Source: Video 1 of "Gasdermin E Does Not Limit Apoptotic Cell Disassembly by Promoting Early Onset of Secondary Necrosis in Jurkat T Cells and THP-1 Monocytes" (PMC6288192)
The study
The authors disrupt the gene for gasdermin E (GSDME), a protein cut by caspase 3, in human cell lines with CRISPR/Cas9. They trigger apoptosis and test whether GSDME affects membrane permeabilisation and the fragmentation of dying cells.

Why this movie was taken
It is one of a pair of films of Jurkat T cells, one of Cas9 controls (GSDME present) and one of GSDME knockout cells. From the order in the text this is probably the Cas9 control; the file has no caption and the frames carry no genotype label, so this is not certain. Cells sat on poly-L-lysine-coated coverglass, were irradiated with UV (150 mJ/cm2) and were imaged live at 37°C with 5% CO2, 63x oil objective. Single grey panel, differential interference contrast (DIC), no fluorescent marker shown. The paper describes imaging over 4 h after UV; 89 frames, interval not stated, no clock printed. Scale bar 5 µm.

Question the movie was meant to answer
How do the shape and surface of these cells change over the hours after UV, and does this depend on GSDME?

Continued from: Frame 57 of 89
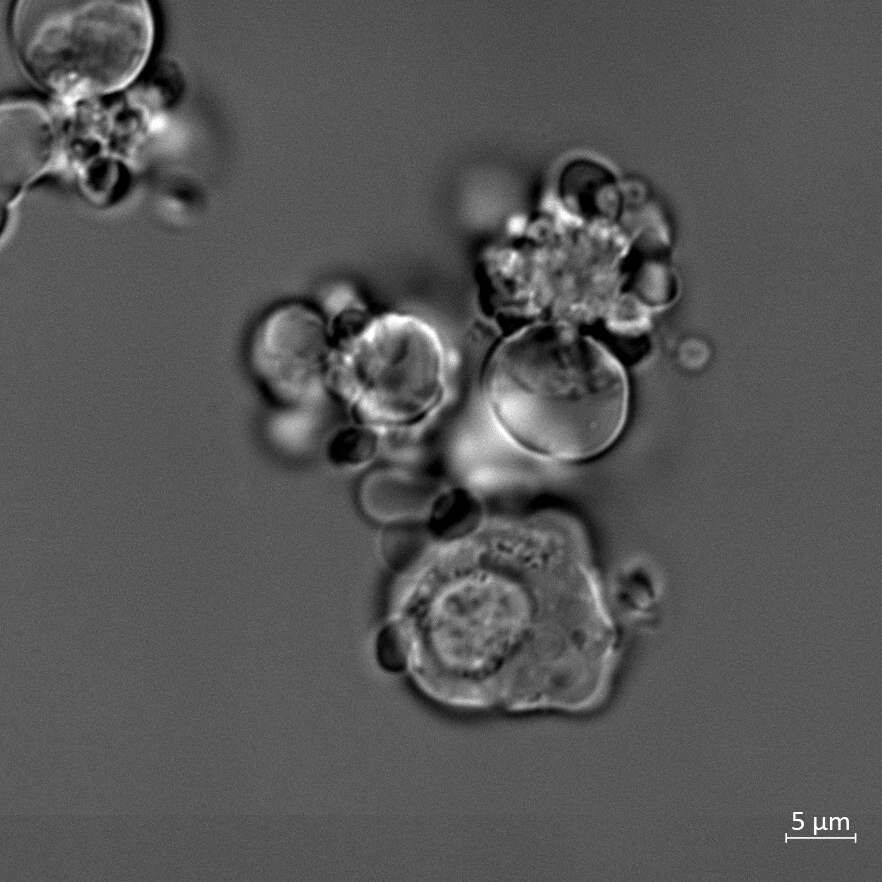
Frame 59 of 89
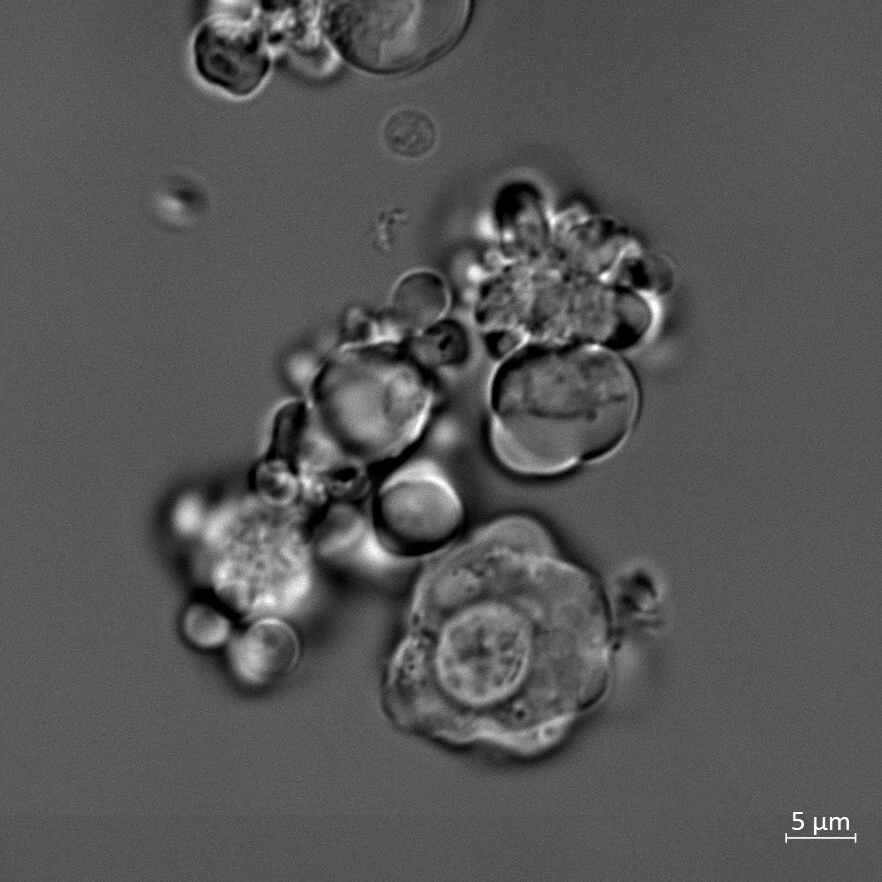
The most active cell's balloon is still being reshaped, so my picture of one passively filling sphere was too simple. By frame 58 it has a granular compartment next to the core and a clear bulb about 7-8 µm wide beyond a waist. One frame later the two have drawn back into a rounded lobe about 10 µm across, with a dark line still separating granular from clear contents. The line may be old cortex that held organelles back while membrane peeled away beyond it, though overlapping lobes could look similar. Re-rounding fits residual cortical contraction or membrane tension better than steady osmotic swelling alone, but does not exclude water entry or pores.

The isolated cell raises and reshapes broad, smooth blebs and now spans about 16-17 µm; flattening or swelling could widen it. Its granules and probable nucleus persist, so gross lysis remains unsupported.

The pair's upper cell appears to lengthen, then form a smooth 8-9 µm lobe. The granular body now beside it could be its lower partner returning to focus or another arrival.

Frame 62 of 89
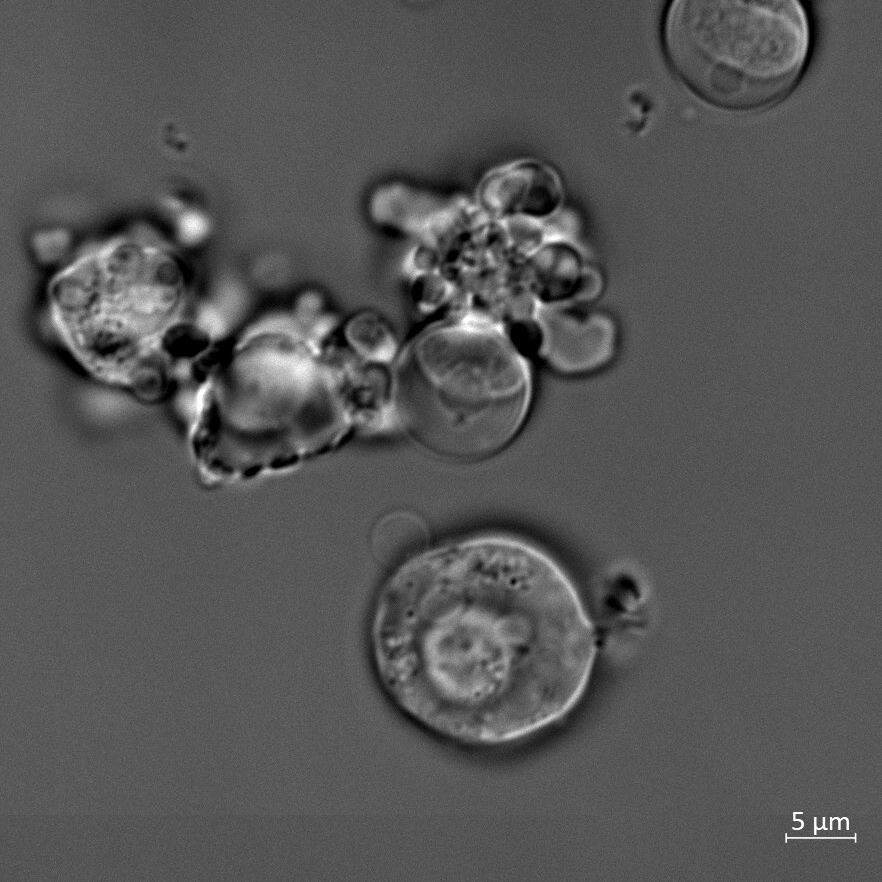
The isolated cell has stopped reshaping its surface. By frame 60 its broad blebs and angular corners have smoothed into a nearly round outline, which holds through frame 62. Cortical contraction has probably faded, leaving tension or internal pressure to round the cell, a possible step toward secondary necrosis. But it spans about 15-16 µm, slightly less than before, so swelling is not shown. Organelles remain, and the nucleus-like compartment's blurred edge may be focus or breakdown. A faint 4 µm vesicle now lies beside it, nearly as clear as the medium, suggesting dilute or leaked contents.

The most active cell behaves differently at its two ends. Its balloon settles into a 10 µm sphere with a granular inner compartment, while its core shrinks and keeps remaking blebs, so contractility survives there.

The pair's upper cell probably still contracts too: small bumps replace its smooth lobe by frame 61, then a beaded, angular edge appears. Its cluster swings around the balloon, probably drifting on weak adhesions.

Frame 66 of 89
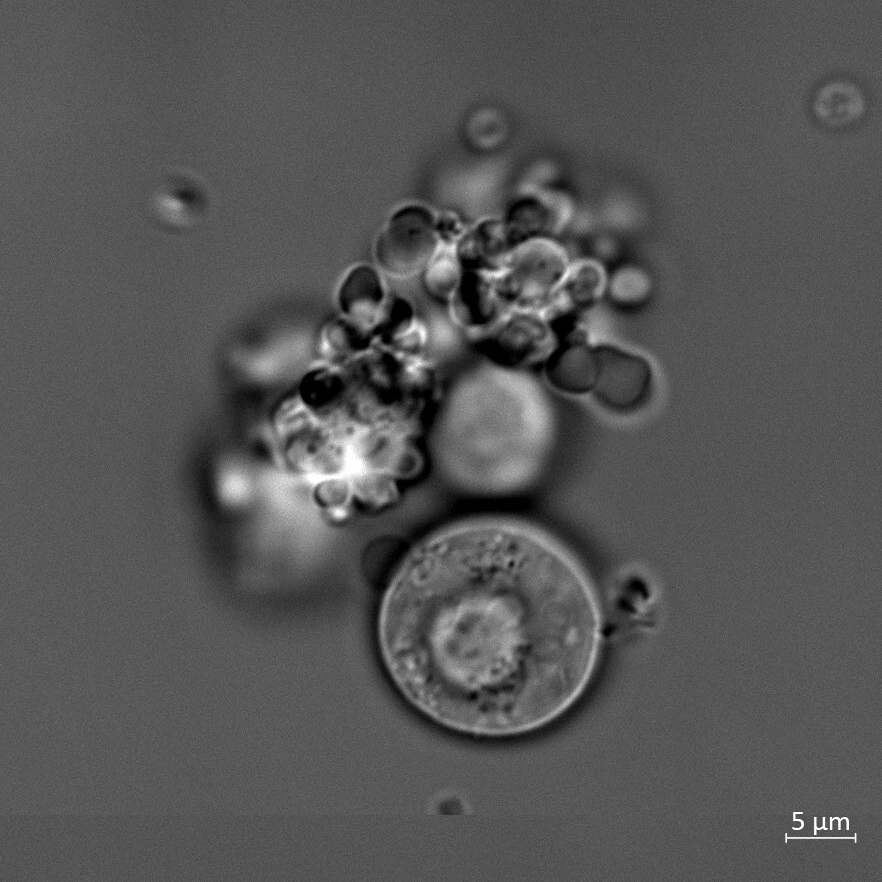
The most active cell's granular core is now breaking up into lobes while its balloon persists as a separate domain. Through frame 63 the core is a dense centre ringed by blebs. By frames 64-66 a looser cluster of smooth lobes, mostly 2-5 µm wide, replaces it, probably as residual contraction and cytoskeletal cleavage divide the contents. Necks may still join them. The balloon had not settled as I wrote: it bulges to one side at frame 63, then re-rounds, and its inner compartment changes from a lens to a rounder body. At frame 66 it is out of focus, so its blurred interior is not evidence of lysis.

The pair's upper cell probably still contracts, since its edge is finely scalloped at frame 65 and knobbly with small blebs at frame 66, though rotation contributes.

The isolated cell becomes more evenly circular at about 15-16 µm, keeping its granules and nucleus-like compartment. This supports faded contractility, without clear swelling or lysis. It stays put while the others swing around it, so it is probably better anchored.

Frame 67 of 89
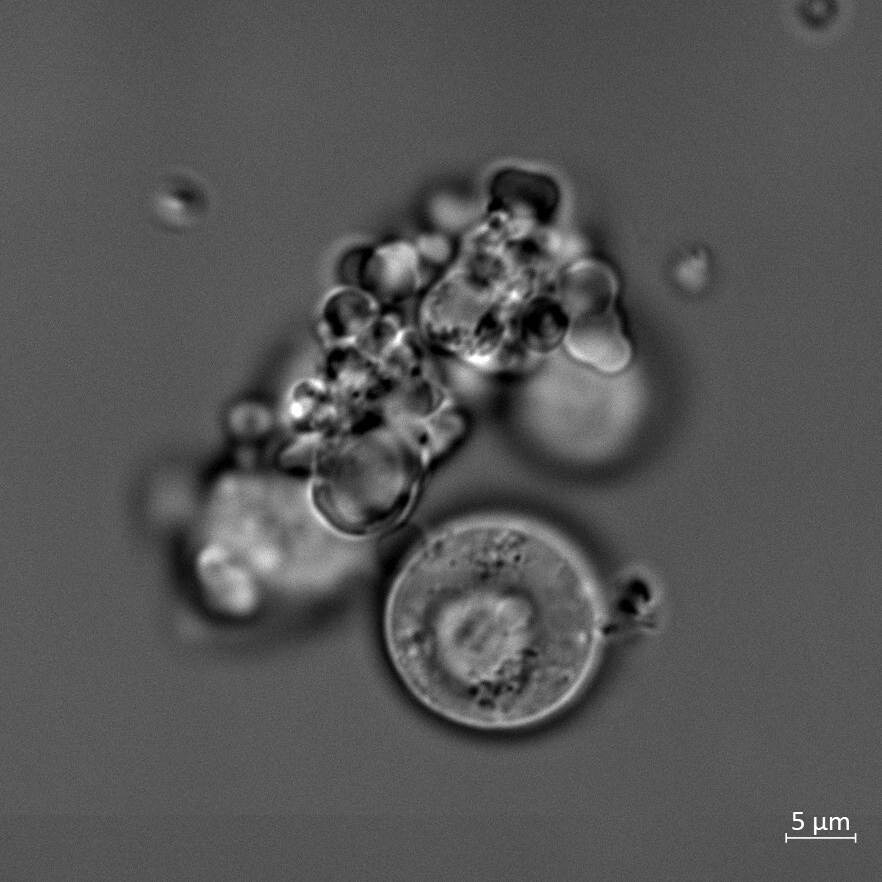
The pair's upper cell has traded many small blebs for one large one, so its cortex and membrane can still be remodelled quickly. Within one frame its knobbly end gives way to a smooth lobe 7-8 µm across, while dark, granular material stays crowded behind it. A second contour lies about 1 µm inside the lobe's outer edge. Probably membrane has peeled off an older cortex and fluid cytoplasm has filled the gap, though overlapping lobes or rotation of the cluster could look similar. Water entry could help inflate it, but its shape cannot show whether pores have opened.

The most active cell's core has gathered from loose lobes into a more compact, granular body, so "breaking up" was premature; cytoplasmic bridges probably let contents flow back, although its turning also changes the view. Its balloon persists out of focus at about 9 µm.

The isolated cell is essentially unchanged at 15-16 µm, retaining its granules and nucleus-like compartment, which again argues against gross lysis.

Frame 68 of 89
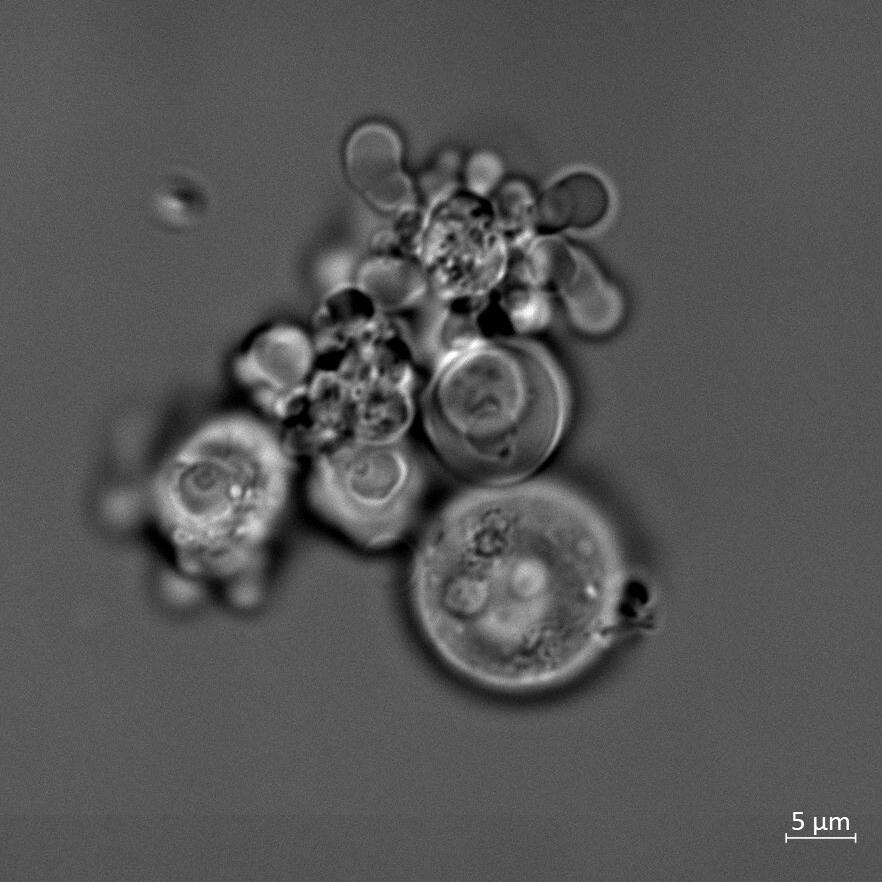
The balloon has survived as a closed, structured compartment, so its earlier blur was indeed a focus effect and not lysis. Back in focus, the most active cell's balloon is still about 10 µm wide, with a granular 6 µm sphere and a crescent of material set in clear contents. Retained organelles behind old cortex, or an enclosed bleb, could explain this.

The core beside it now shows a compact 6 µm granular body, with smooth lobes up to 6 µm long radiating outward, some narrowed at a waist. Remaining contractility has probably pushed fluid cytoplasm outward while organelles stayed central, although turning and the focus shift also expose new lobes. The pair's upper cell keeps its smooth lobe, with an angular edge and a smaller inner contour.

The isolated cell has moved about 3 µm past debris that stayed put, so "better anchored" no longer holds. Several smaller round bodies appear where its nucleus-like compartment was seen: rolling or nuclear fragmentation could do this. It remains about 15 µm wide, without gross lysis.

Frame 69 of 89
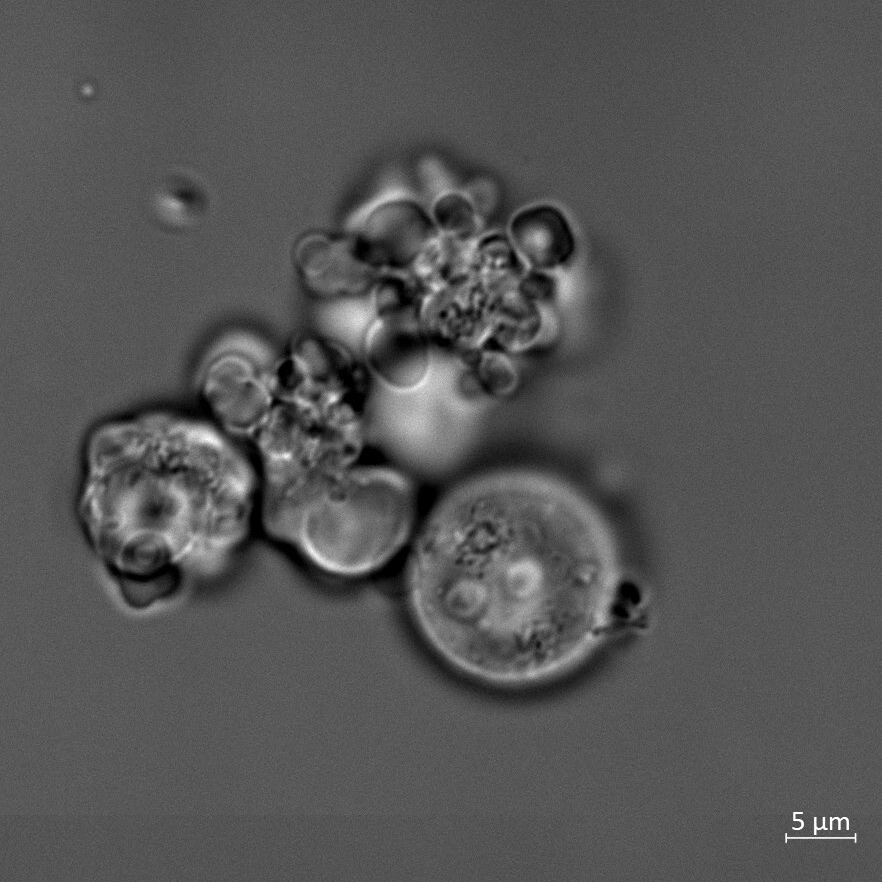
The pair's upper cell still lets material pass between its lobe and granular body. The smooth contour inside the lobe widens from about 4 to 7-8 µm, and a broad shoulder and trailing granules now link it to the body. Probably fluid cytoplasm has filled a new bulge while a remaining cortical mesh holds most organelles back. Water entry could add to it, and turning or focus may exaggerate the change.

The most active cell's long, waisted lobes are gone. Shorter ones, mostly 2-5 µm, now ring a looser granular core, so contraction, retraction or rotation has rearranged them. Its balloon is again out of focus.

The isolated cell remains about 15 µm wide, with the same two round bodies and granule clusters in nearly unchanged positions. Its interior looks inactive yet retained, without gross lysis; the round bodies could be nuclear fragments.

The granular cell at the cluster's edge, whose identity is uncertain, comes into focus at about 12 µm with a scalloped border; focus alone could account for its apparent growth.

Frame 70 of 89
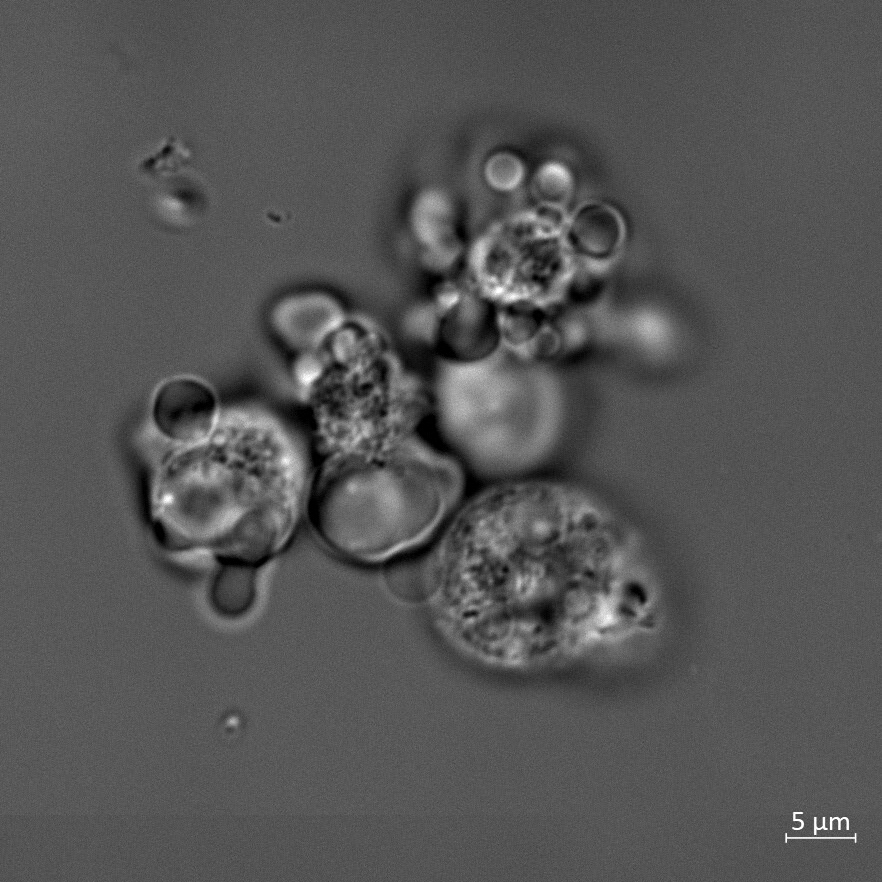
The isolated cell has changed abruptly after many quiet frames, making it the first real candidate here for late loss of membrane integrity. Its even 15 µm outline gives way to an oval, blurred-edged body about 14 by 17 µm that tapers toward the attached debris. Granules once held in two clusters now spread through most of it, and its two round bodies can no longer be picked out. The debris stuck at its edge stays as sharp as before, so a focus shift is an unlikely cause. Rupture and partial collapse fit best, because a cell that merely rolled or flattened should keep a smooth rim. The granules have not dispersed into the medium, so cytoskeleton and organelles still hold together.

The other cells still rearrange. The most active cell's core gathers into a 7 µm granular body ringed by rounder, more separate lobes, while its balloon persists. The pair's upper cell now has a sharp boundary between packed organelles and its clear lobe, supporting the idea of a cortical mesh as a sieve. The edge cell shows two smooth blebs of 3-5 µm, one on a neck, so its cortex probably still contracts.

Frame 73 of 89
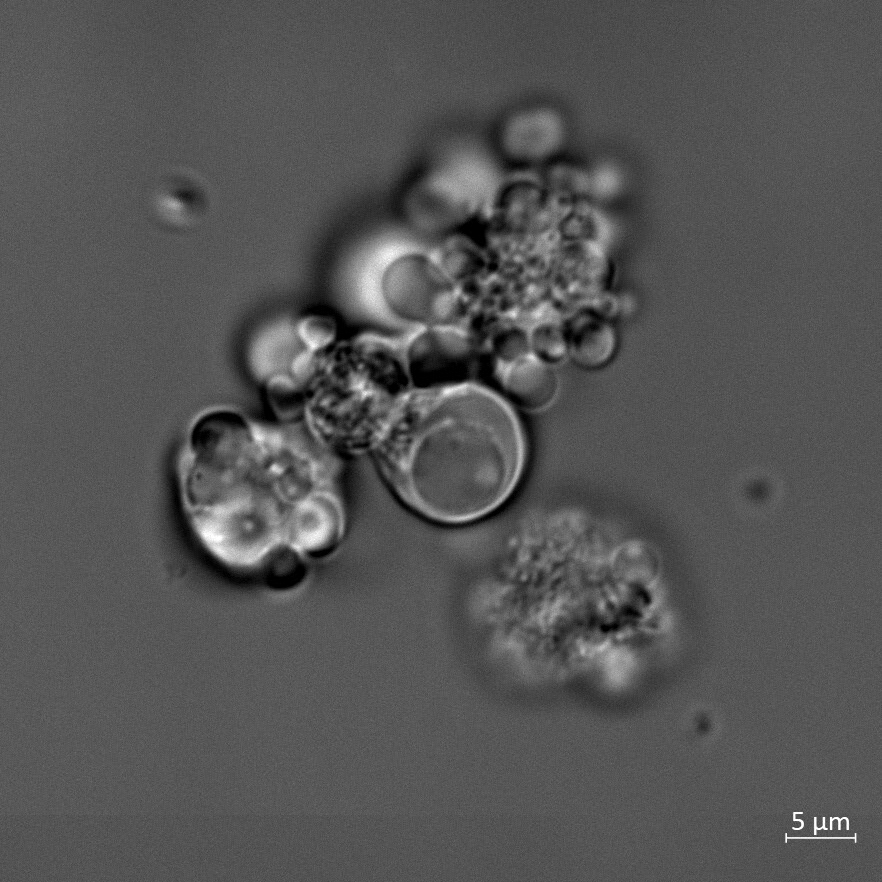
The isolated cell's smooth rim has not returned, which strengthens the case for late loss of membrane integrity. At frame 71 it is still a rounded body packed with sharp granules, but by frames 72-73 it is a ragged, blurred granular mass about 13 µm across with no continuous edge. Rupture would let fluid escape while cytoskeleton and organelles stay clumped. Because the cell is also partly out of focus, this remains probable, and shape cannot say whether GSDME pores caused it.

The pair's upper cell inflates its lobe from about 8 by 10 µm to a taut 10 µm sphere enclosing a smooth 6-7 µm compartment. Granules now lie in the neck, so the proposed cortical sieve is leaky or giving way there. Water entry or fluid squeezed from the body could drive the rounding.

The most active cell's balloon leaves its place beside the core at frame 71. By frame 73 a large out-of-focus body lies on the core's other side, so the balloon may have swung out of the plane as the cluster turned, although a burst or detachment is not excluded. Its core appears loose, compact, then spread among many small lobes, through contraction, turning or both.

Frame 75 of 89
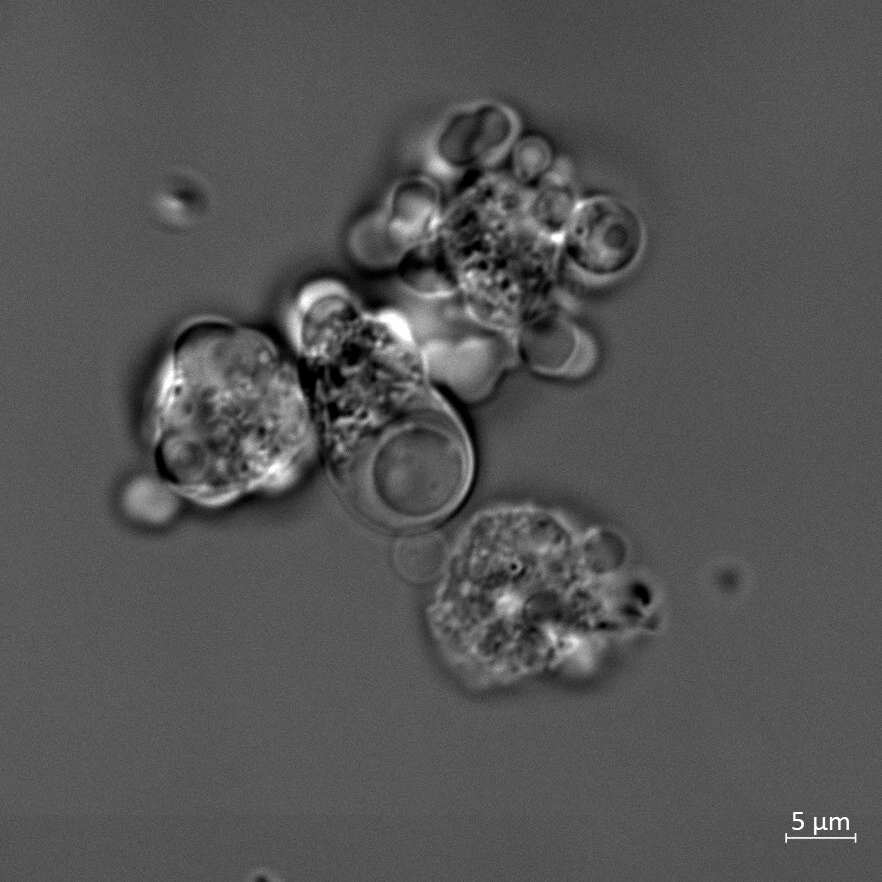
The pair's upper cell has opened the neck between its organelle-filled body and its clear lobe. The neck still pinches at frame 74. By frame 75 it has opened, making one smooth body about 17-18 by 10 µm. Granules now reach the inner compartment, although most still fill the opposite end. The cortical sieve I proposed has probably relaxed or been dismantled at the neck, though rotation could hide a remaining waist. The compartment stays about 6.5 µm wide and sharply bounded, so it is probably a closed structure, perhaps a nuclear remnant, vacuole or enclosed bleb.

The isolated cell, back in focus, is a granular mass about 11-13 µm across, with a finely ragged edge and no smooth rim. Part of the blur at frames 72-73 was focus, but the lost rim is real, which further supports rupture with organelles left clumped.

The most active cell's core gathers, then lengthens, as many small lobes give way to fewer of 4-5 µm. The edge cell's blebs largely merge into a rounder outline, perhaps as its contraction fades.

